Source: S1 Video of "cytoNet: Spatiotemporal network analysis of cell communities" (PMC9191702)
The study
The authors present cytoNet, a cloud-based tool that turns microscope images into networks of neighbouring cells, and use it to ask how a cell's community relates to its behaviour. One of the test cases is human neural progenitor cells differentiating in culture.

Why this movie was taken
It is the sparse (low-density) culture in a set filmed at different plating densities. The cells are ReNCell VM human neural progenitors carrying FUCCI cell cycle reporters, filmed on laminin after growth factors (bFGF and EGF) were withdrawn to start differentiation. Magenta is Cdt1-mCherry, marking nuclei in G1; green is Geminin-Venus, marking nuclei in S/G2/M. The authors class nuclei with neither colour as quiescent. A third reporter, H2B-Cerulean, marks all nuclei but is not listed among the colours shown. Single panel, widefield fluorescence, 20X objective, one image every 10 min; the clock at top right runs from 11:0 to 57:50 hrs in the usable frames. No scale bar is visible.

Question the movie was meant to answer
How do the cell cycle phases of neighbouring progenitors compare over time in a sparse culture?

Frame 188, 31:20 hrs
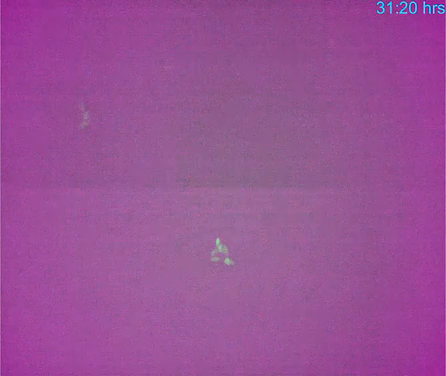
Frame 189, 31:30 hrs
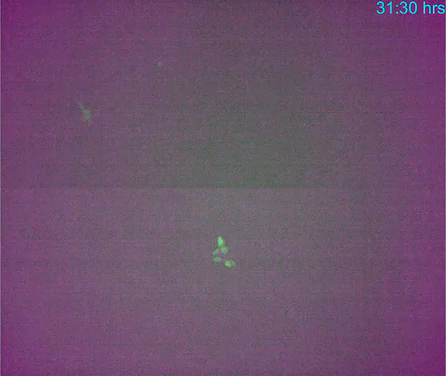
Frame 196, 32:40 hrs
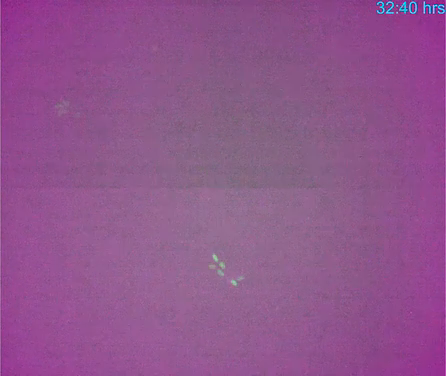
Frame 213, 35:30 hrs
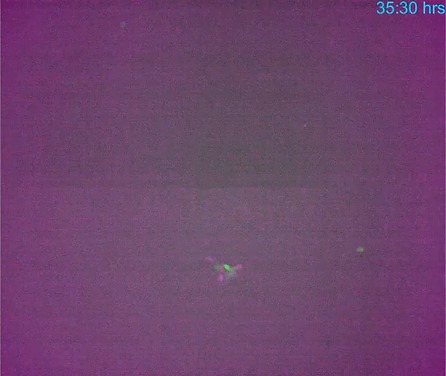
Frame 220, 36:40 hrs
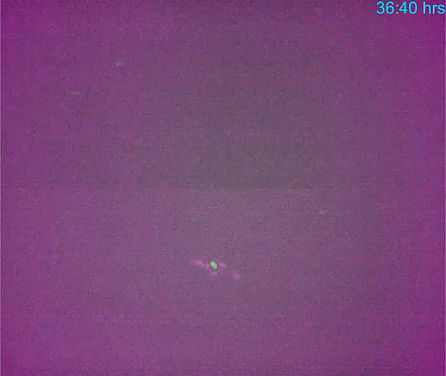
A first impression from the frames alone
Reporter-positive nuclei do not increase as the divisions predict: daughters seem to be missing. Seen: eight Geminin nuclei at 27:40. Geminin is lost cell by cell by 36:10, with one laggard. Only about five Cdt1 nuclei and that laggard are then clear at 36:40, and roughly ten to fifteen coloured nuclei are visible in the central community between 43 and 58 h despite further divisions and arriving cells. Inference: if the seven other cells divided, about fourteen daughters plus the laggard should have existed by 36:40. The shortfall could be daughters in the dark window after mitosis, true quiescence (neither reporter), transgene silencing, death, overlap, or Geminin loss without division. The first option cannot easily explain a deficit lasting many hours. The hidden cells could be the ones answering mitogen withdrawal, so counting only coloured nuclei would overstate how much of the clone still cycles.

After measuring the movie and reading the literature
Missing daughter cells are mostly present but colourless
In one small clone of brain progenitors, most daughter cells that seemed to vanish after division (about 13 of the 15 expected) are still there but partly without a visible cell-cycle colour, and the colourless group shrinks within a few hours as the other colour returns.

What could not be tested comes first: identities cannot be followed through the crowded frames 212-232, and raw H2B images of this clone are not supplied. The claim is therefore about counts in one clone, with two nuclei followed individually.

The first reader saw eight Geminin-positive progenitors give too few coloured nuclei. In the two-colour movie that is so: eight green nuclei, lost one by one, a laggard, and about 5-7 faint magenta nuclei at 36:40. The paper's S2 video shows the same field with each segmented nucleus outlined, colourless ones in blue.

With it, most of the shortfall goes. At frame 206, when two cells have divided, 10 of 10 expected nuclei are outlined. At 36:40 I count about 13 of 15 (12-14), about five of them blue. One to three stay unaccounted for; overlap, a death or a missed division would each do. The blue outlines carry no more signal than outlines shifted onto empty background, while Cdt1 outlines stand 6.3-6.6 SD above it.

The colourless class falls from 3.7-3.8 to 1.2 nucleus-equivalents by 39-41 h as Cdt1 climbs from 4.4 to 6.7. Two of two nuclei that could be followed went from blue to magenta after about 1.3 h. The preceding wave shows a similar colourless rise and fall. Published work assigns FUCCI-negative cells to very early G1. That cause is inferred here.

Several measurements cut the other way. Colour calls flicker: one pair reads magenta, blue and magenta again within 40 minutes, and blue and magenta changes are anticorrelated. Thresholding therefore contributes, and dark cannot be separated from faint. The automated count under-reads in clusters (9.7 at 36-37 h) and never itself reaches 15 before frame 300. Some blue persists after 43 h, so a minor quiescent fraction is not excluded.

The later plateau has ordinary contributors: only three or four equivalents carry Geminin at 41-46 h, and a phase-bright body is shed at about 40 h, which I infer is a dying cell.

The paper labels blue nuclei 'quiescent'. In this clone that label covers at least two nuclei that regained Cdt1, and an immobile bright pair. In the dense culture colourless outlines accumulate to about 0.7 while Geminin falls to 0.04; that may be quiescence but was not tracked. The observation is partly right, a many-hours loss of daughters is not supported, and the explanation is known reporter behaviour.

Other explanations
Sub-threshold Cdt1, flickering labels and overlap as the main cause, without a real dark phase: about 12%. For: flicker, weak red in S1, merged nuclei. Against: averaged blue outlines are no brighter than shifted background, and the two followed nuclei were blue for about 1.3 h mostly without a break.
Lasting quiescence of part of this clone: about 7% as the main cause; a minor fraction is not excluded. For: blue at 1-5 equivalents after 43 h, including debris and phase-bright bodies. Against: the population drop by 39-41 h.
Death: about 3% as the main cause at 36:40, where about 13 outlines remain. For a later contribution: shed body and later bodies; no death marker was available.
Geminin loss without division: about 2% as the main cause; one or two cases fit within the count error. Against: 2 of 2 early losses left four nuclei at frame 206.
Transgene silencing: about 1%. Against: the two followed dark nuclei regained Cdt1.
Decode or splice artefact: not supported; S1 and S2 positions match in the frames compared.

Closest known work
Nearest: PMC3774768 (opened at the relevant passage), mouse Fucci immune cells: double-negative cells are very early G1, and the brightest Cdt1 cells G0. Same: colourless is an early-G1 state. Differs: mouse, flow cytometry.
PMC9537338 (opened at passages): FUCCI-negative endothelial cells treated as early G1; their reporter does not separate G1 from G0. Differs: endothelium.
PMC9191702 (source, opened): shows these nuclei, labels them quiescent.
PMC5427856 (abstract only): ReNcell VM G0 arrest after USP9X loss; different question.
Left as new: only the count for this one clone and the caveat about the 'quiescent' label.

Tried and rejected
First debris mask misplaced, corrected; a check's blue trace not used. Some crops in checks were off-centre and not counted. The claim that most dark nuclei individually convert was narrowed to a population trend plus 2 of 2 followed, after a check showed label flicker. The lengthening idea was downgraded because the 50% lag is unchanged. The 1.8 SD red value at frame 220 was rechecked against shifted outlines and is not above background over 214-232. Dense S3/S4 checked only in aggregate: blue outlines are dark there too (red -0.3 to -0.9 SD). Searches for a ReNcell FUCCI dark-window paper found no direct match.

